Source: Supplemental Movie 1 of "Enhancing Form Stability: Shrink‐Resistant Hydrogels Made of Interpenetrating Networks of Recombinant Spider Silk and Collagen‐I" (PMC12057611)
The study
The authors mix a recombinant spider silk protein carrying an RGD cell-binding motif, eADF4(C16)-RGD, with rat tail collagen-I, embed fibroblasts, C2C12 myoblasts or cardiomyocytes derived from human induced pluripotent stem cells (hiPSC) in the gels, and test how the gels and cells behave.

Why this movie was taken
It belongs to the test of the composite gel for cardiac tissue engineering. hiPSC-cardiomyocytes were embedded at 25 million cells per mL in 25 µL drops of 10 mg/mL silk and 1.6 mg/mL collagen-I and cultured free floating. The text cites this movie for the first week of culture, probably day 7; the exact day is not given in the caption and is not printed in the frames. No drug treatment is mentioned for it. Single panel, greyscale, apparently transmitted light, with no fluorescent marker. The printed clock runs from 0.00 to 9.51 s over 143 frames, about 0.07 s apart. No scale bar.

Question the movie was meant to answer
Do the embedded cells and the surrounding gel move over these seconds, and if so, where and with what timing?

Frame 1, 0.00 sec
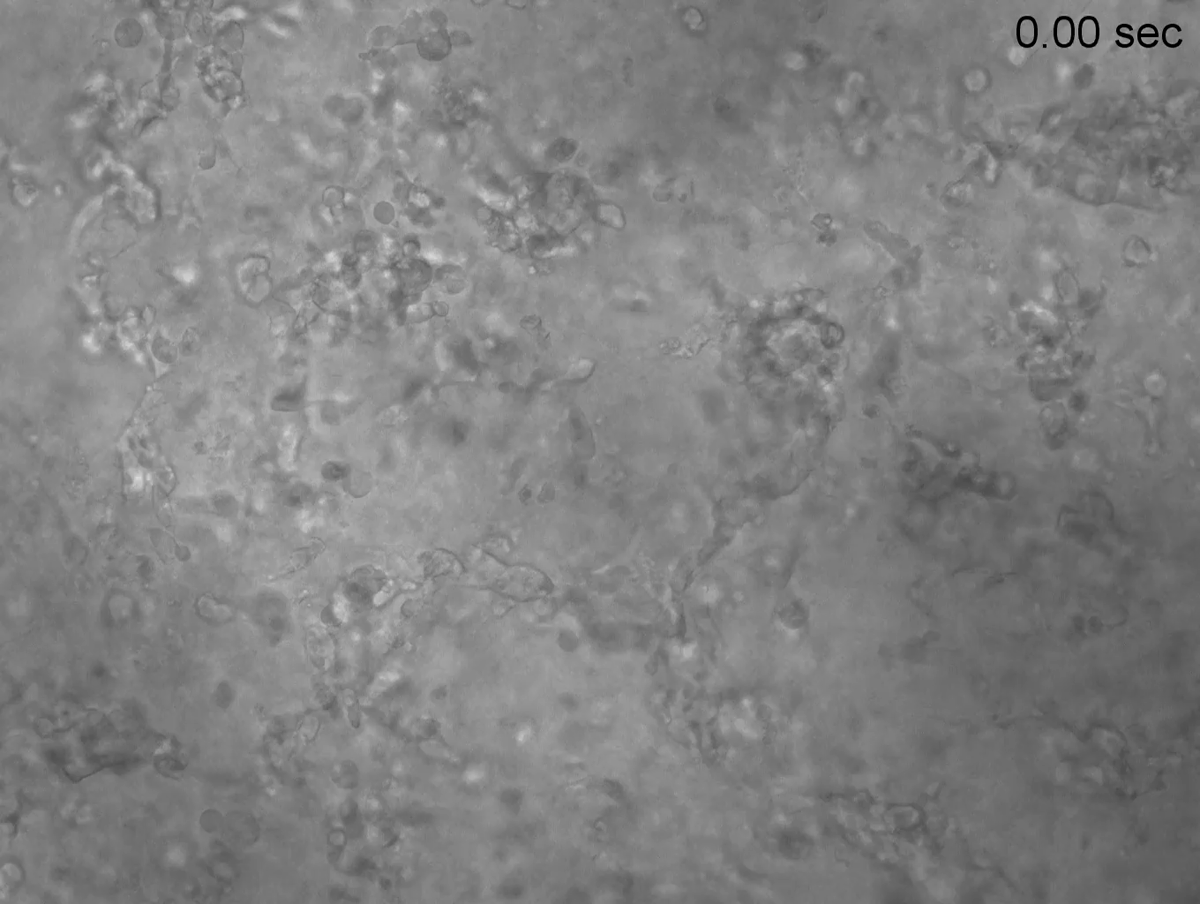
Cardiomyocytes derived from hiPSCs sit throughout a soft gel of RGD-bearing spider silk and collagen-I, and after several days they have not stayed evenly dispersed. Many are gathered in compact clusters, and elongated cells or cell strands run between some of them, such as the bent strand descending from the round cluster in the close-up. Other cells remain single and rounded; some of these are probably poorly attached or dead, though transmitted light cannot settle viability or identity.

In other cultures, hiPSC-cardiomyocytes are immature enough to fire spontaneously. Each action potential admits calcium, which triggers further release from the sarcoplasmic reticulum and shortens the sarcomeres; calcium removal then lets them relax. Gap junctions can carry excitation between touching cells, while integrins gripping RGD or collagen pass force to the matrix, whose elasticity helps restore length.

The movie therefore tests two links: whether cells contract, and whether their pull deforms the gel. Clusters moving together would suggest electrical coupling, but the gel could also drag passive neighbours. Independent rhythms would suggest separate pacemakers.

For now, the strands make a plausible path for force or excitation, but one still frame cannot show whether the cells are resting, shortened or quiescent.

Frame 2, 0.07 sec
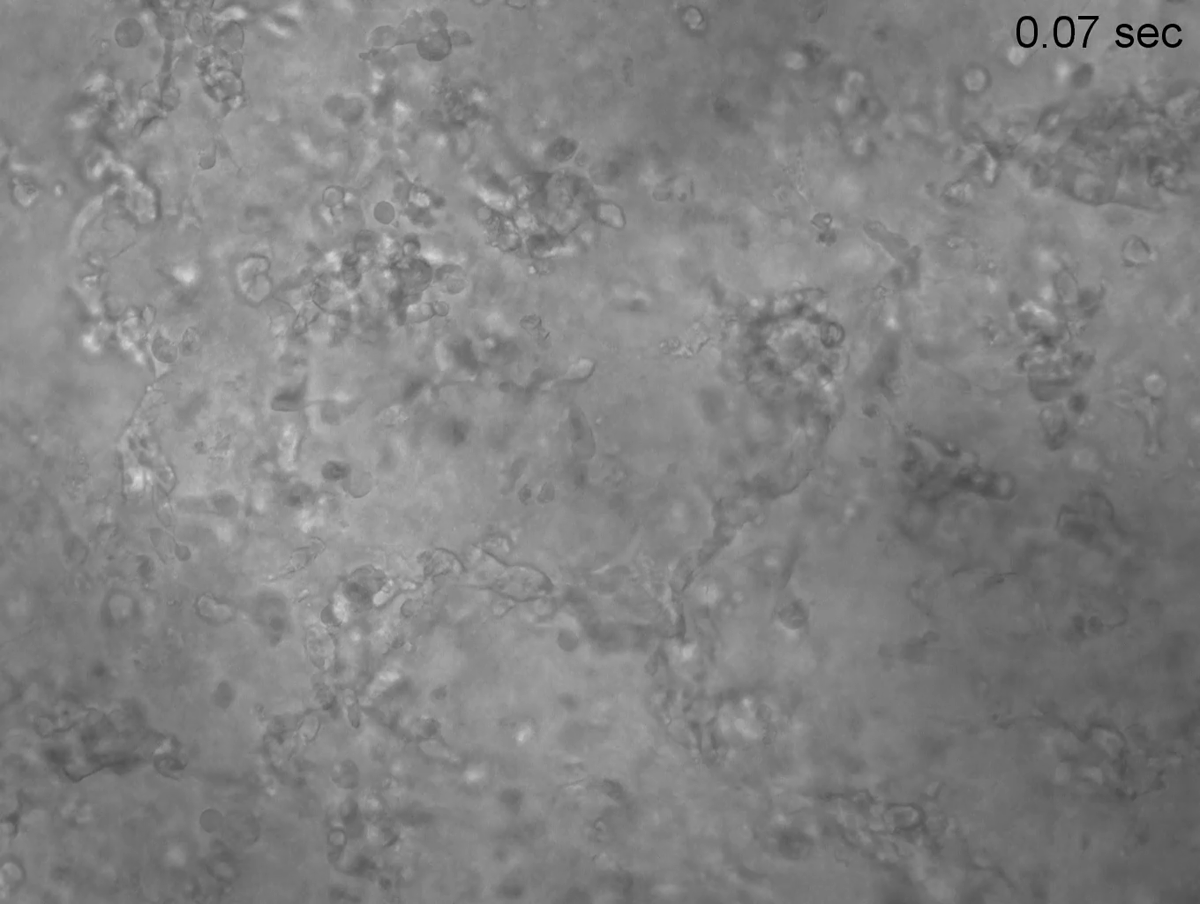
The cells and gel are already moving in this 0.07 s step, so the culture is probably caught partway through a mechanical event rather than at rest. The round cluster and the upper part of its strand slip by about 2 to 3% of a rounded cell's width, away from the strand's foot, while the dark multicellular clump slips slightly back toward the round cluster. Because the bend of the strand moves and its foot hardly does, the strand lengthens by a fraction of a percent.

In single hiPSC-cardiomyocytes filmed elsewhere, shortening takes about 0.16 to 0.45 s and relaxation about 0.2 to 0.6 s (PMC3984432), so one step samples only a small part of either phase. Lengthening would fit sarcomeres letting go after calcium has been cleared, with the strained silk-collagen network drawing tissue back. A passive drift of the free-floating gel would look the same over a single step. Telling them apart needs a movement that continues, slows and later reverses.

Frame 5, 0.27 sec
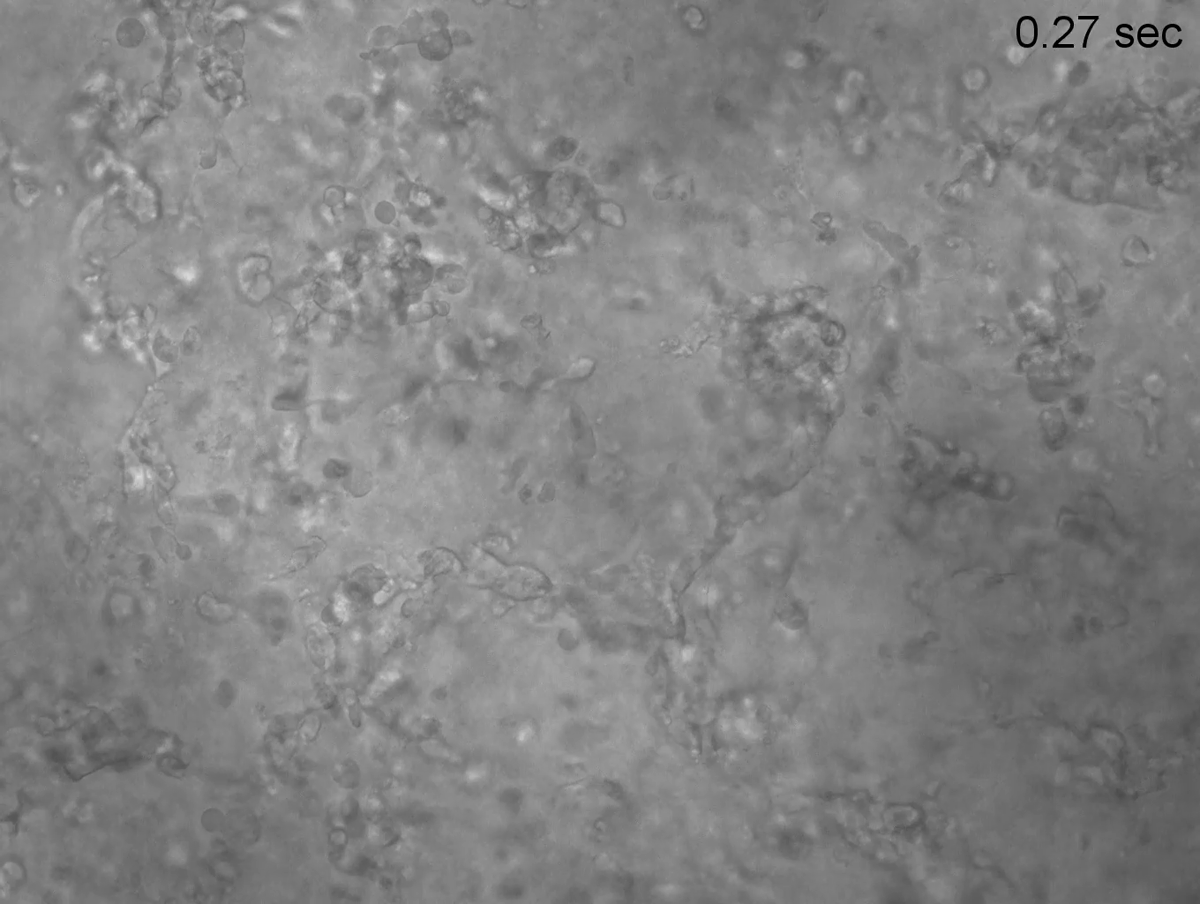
The gel keeps moving back and the strand keeps lengthening, as tissue would while contracted cardiomyocytes relax. Between 0.07 and 0.27 s the distance from the strand's bend to its foot grows by about 1%, and the round cluster slides away from the foot by about 6% of a rounded cell's width. The left-hand clusters slide in nearly the same direction, and the dark clump returns toward the round cluster, so the motion spans the field. The strand and the fine processes at its lower end also become crisper, which adds a component along the viewing axis.

A strand that lengthens while the tissue around it moves by different amounts cannot be explained by refocusing or by the whole gel drifting as one piece. The likeliest reading is the early relaxation of a beat that began before the recording: calcium returns to the sarcoplasmic reticulum, cross-bridges detach, and the elastic silk-collagen network pulls cells back. The strand may itself be relaxing, or may be stretched back by its surroundings. No rhythm or coupling can be judged yet.

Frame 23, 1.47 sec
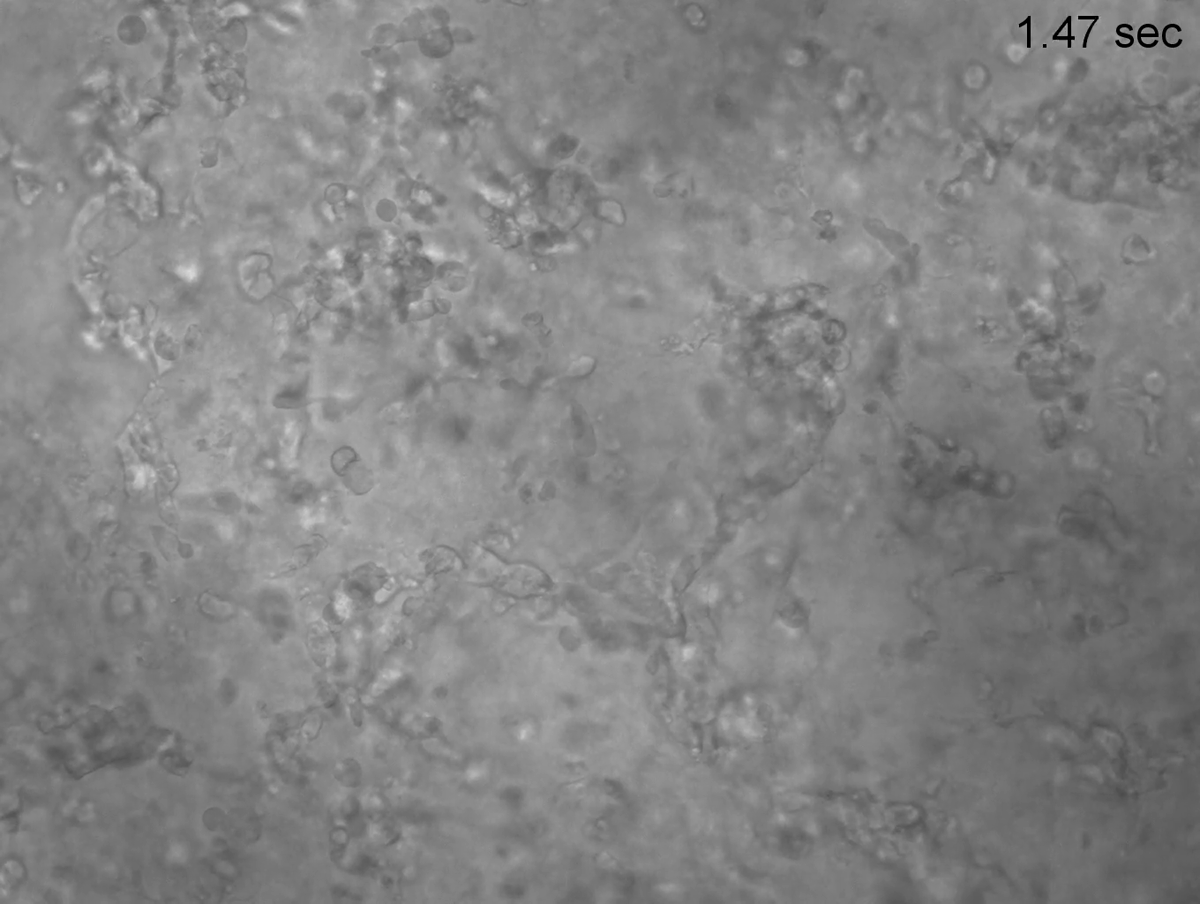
The cells and gel finish recoiling and come to rest, so this is the relaxation of a beat already under way when recording began. The field's displacement falls by half between 0.27 and about 0.6 s, then ever more slowly, and has almost vanished by 1.47 s. The strand regains nearly its full length early, so it recovers faster than the tissue as a whole.

A pair of touching rounded cells below the large left-hand cluster shows the same recovery through depth. Between about 0.47 and 0.87 s its upper member goes from a compact dark body to a sharply outlined round cell, with a slight sideways shift, and then stays so. That is far too fast for spreading or division, so the cell has probably tilted or moved along the viewing axis as the gel relaxed.

The decelerating return suits cross-bridges letting go within a few tenths of a second, followed by slower recoil of a viscous silk-collagen network and slow final clearance of calcium. Quiet settling of the gel is not excluded until the movement repeats.

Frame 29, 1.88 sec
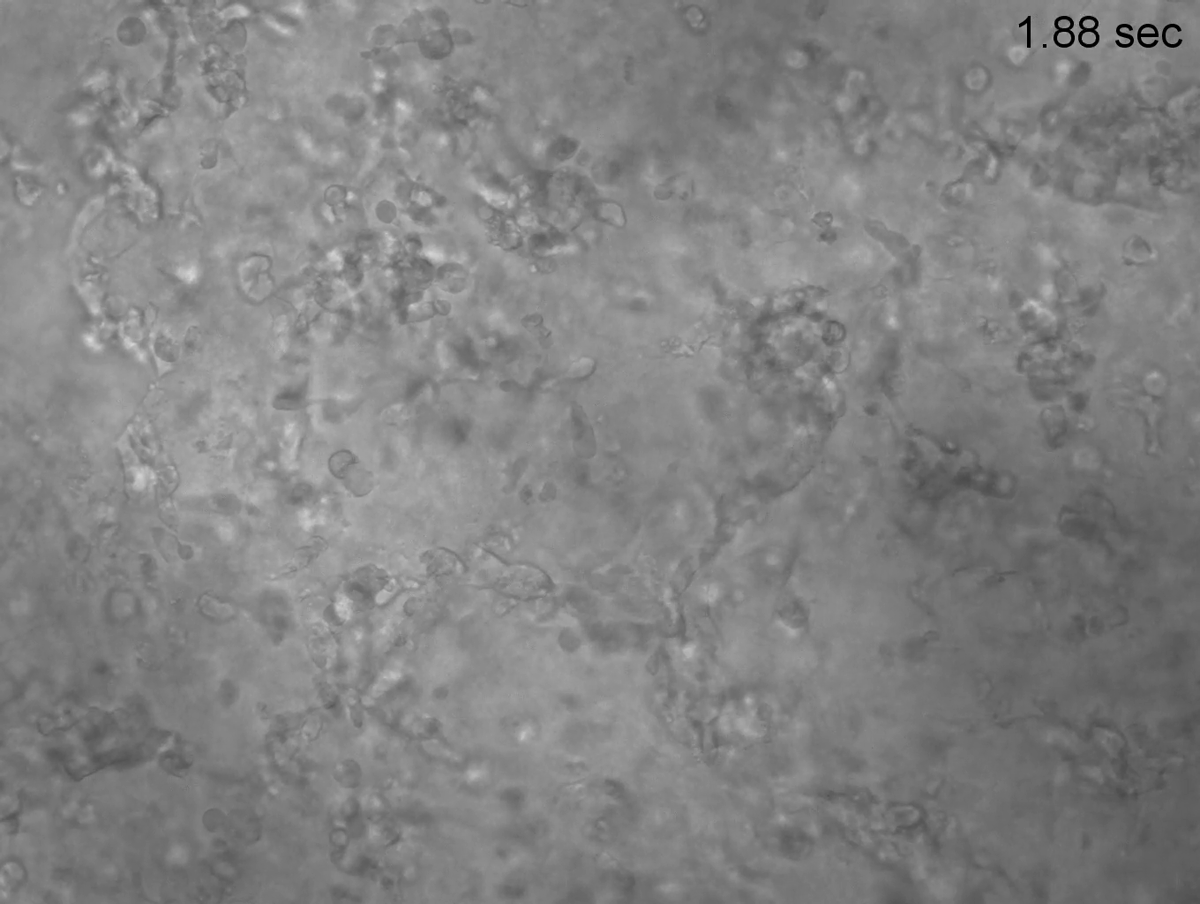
The cardiomyocytes contract again after a rest and abruptly pull the gel. The tissue holds still until about 1.75 s; by 1.88 s it has covered nearly half of a displacement that reaches the far-left clusters as well as the round cluster. The round cluster and the upper strand move fastest, by close to a tenth of a rounded cell's width toward the strand's foot, and the strand begins to shorten, by about 1%. The dark clump moves away from the round cluster. The touching pair slides with the rest but still shows its round rim, so its change through depth has only begun.

The reversal is much faster than the recovery before it, as expected when calcium release drives rapid sarcomere shortening and removal is slower. Returning toward the earlier displaced state after a rest also makes steady settling of the gel unlikely. Both shared electrical activation and a stiff gel dragging passive cells would move distant clusters together, so neither the contracting cells nor their coupling is identified.

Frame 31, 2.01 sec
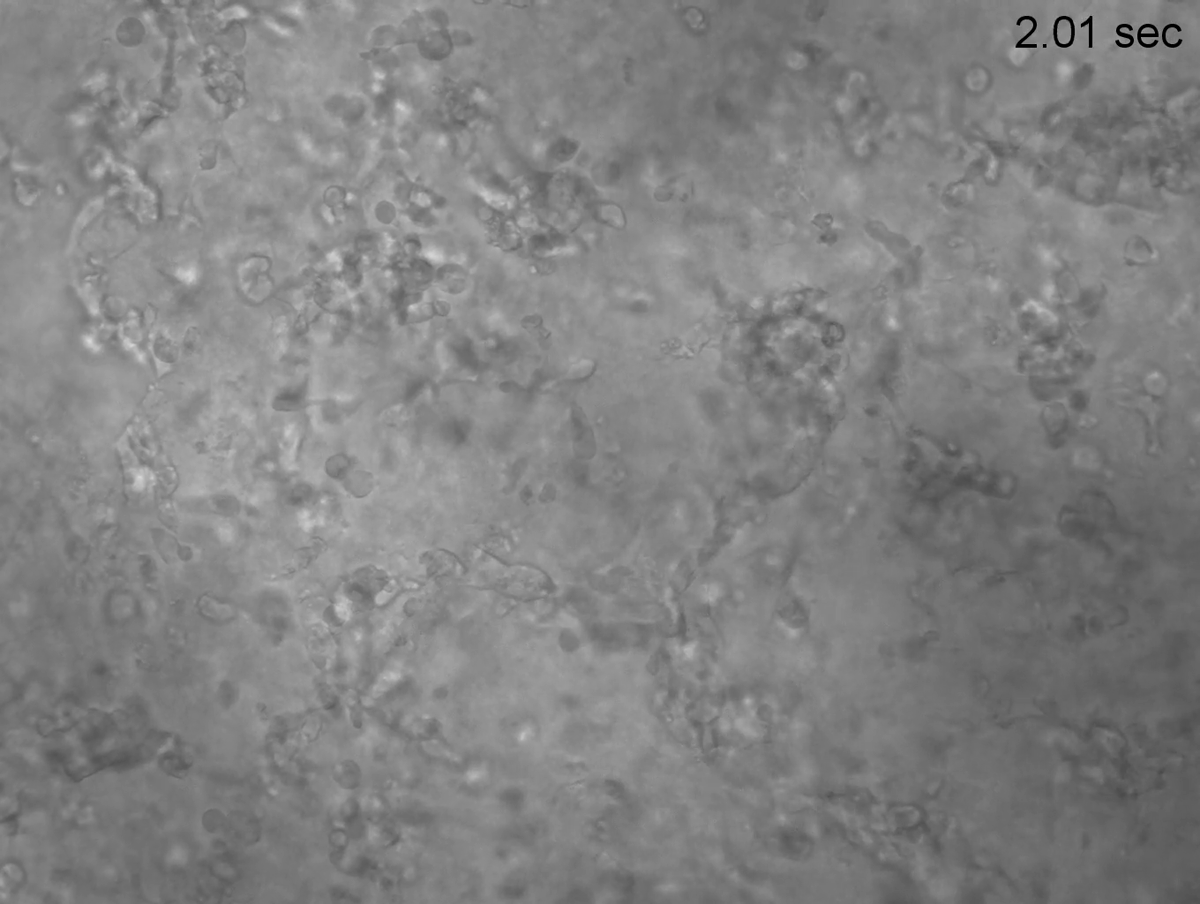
The contraction builds, and the strand shortens with it. Between 1.88 and 2.01 s the distance from the strand's bend to its foot falls to about 2.5% below its resting length, because the bend and the round cluster slide toward a foot that hardly moves. Cells just below the foot shift slightly the opposite way, so tissue converges on the strand's lower half.

The far-left clusters slide nearly as far as the average, in broadly the same direction as the round cluster, so the pull is not local. They move almost as a block, whereas neighbouring structures around the strand change spacing. The touching pair goes with them; its upper cell is still round but its rim has softened and its interior darkened, so it is also moving along the viewing axis.

Shortening over a few tenths of a second suits sarcomeres shortening in an hiPSC-cardiomyocyte strand, with adhesions passing force to the silk-collagen network. The strand could instead be squeezed passively between moving and anchored tissue, so it is a candidate source rather than a proven one.

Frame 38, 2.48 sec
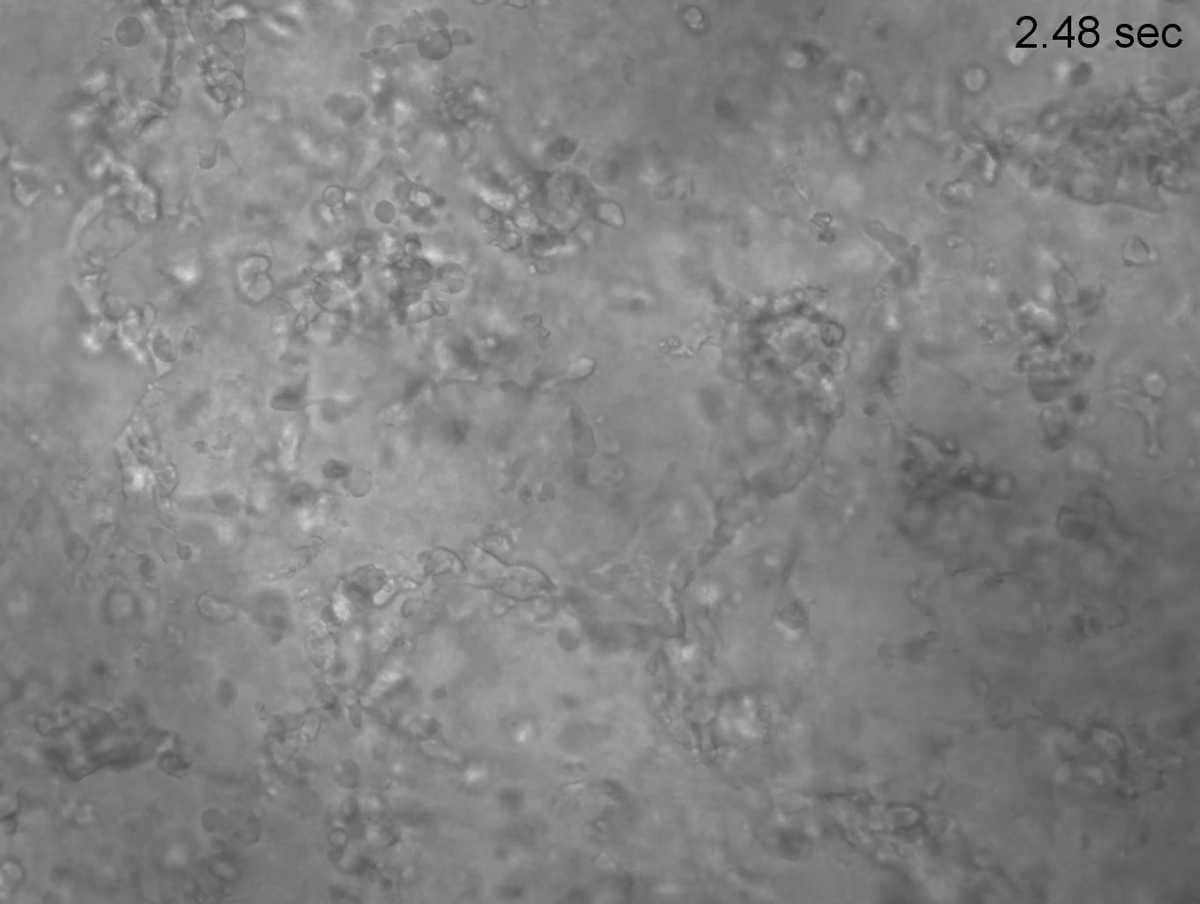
The contraction peaks at about 2.15 to 2.2 s and relaxation starts at once, so the cells do not hold the gel at its limit. At the peak most of the field is displaced by about a tenth of a rounded cell's width and the round cluster by nearly a fifth, with the strand almost 3% shorter than at rest. By 2.48 s more than a third of that displacement has gone, and the strand has regained about half of its lost length.

The touching pair lags behind this sideways motion. Its upper cell reaches its darkest, most compact form only at about 2.3 to 2.5 s, while its lower partner fades. The pair therefore moves on different schedules in the plane and through depth, perhaps because different groups of cells pull in each direction, or because the gel yields slowly.

A peak without a plateau matches single hiPSC-cardiomyocytes at similar rates, where full contraction lasted 0.03 s or less (PMC3984432). Calcium is probably already being removed while the strained silk-collagen network starts to spring back.

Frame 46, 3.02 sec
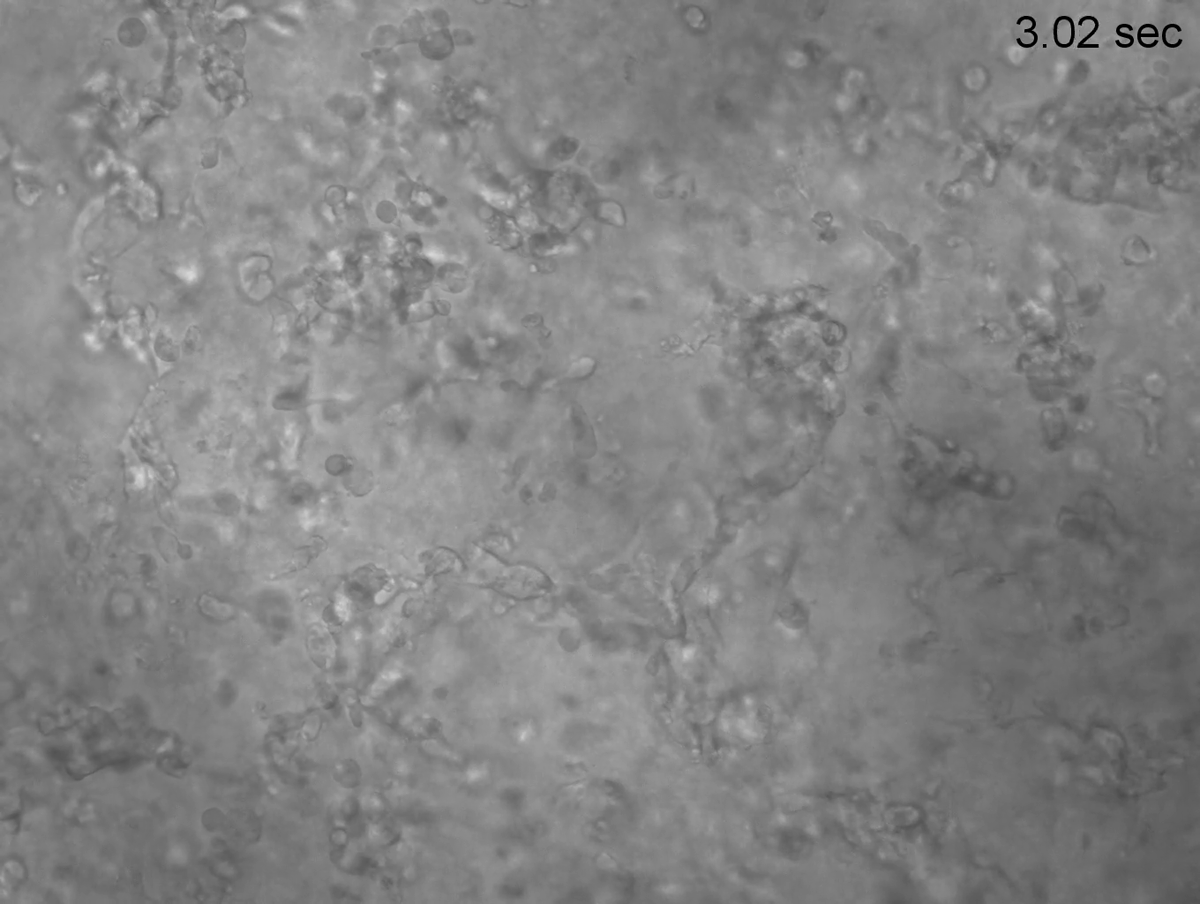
The cells and gel recoil quickly, then pause partway, so relaxation comes in stages. The fast phase ends near 2.65 s, with the strand back within 1% of its resting length. The field is then still displaced by about 40% of the peak, and it stays there to 3.02 s instead of settling fully. The touching pair is in between as well: its upper cell remains dark until about 2.75 s and by 3.02 s is rounder and half-dark, without the sharp rim it had at rest.

This is the second recovery seen. The culture's state at 0.00 s matches the one at about 2.35 s, so the beats are roughly 2.35 s apart, near 25 per minute, though two recoveries are few for calling that regular.

The fast phase probably reflects sarcomeres letting go as calcium falls. The pause could be slow creep of the silk-collagen network, or a small residual or secondary contraction elsewhere in the gel. Far-left and strand-side cells recoil together, which fits coupled cells or one contracting group dragging the gel.

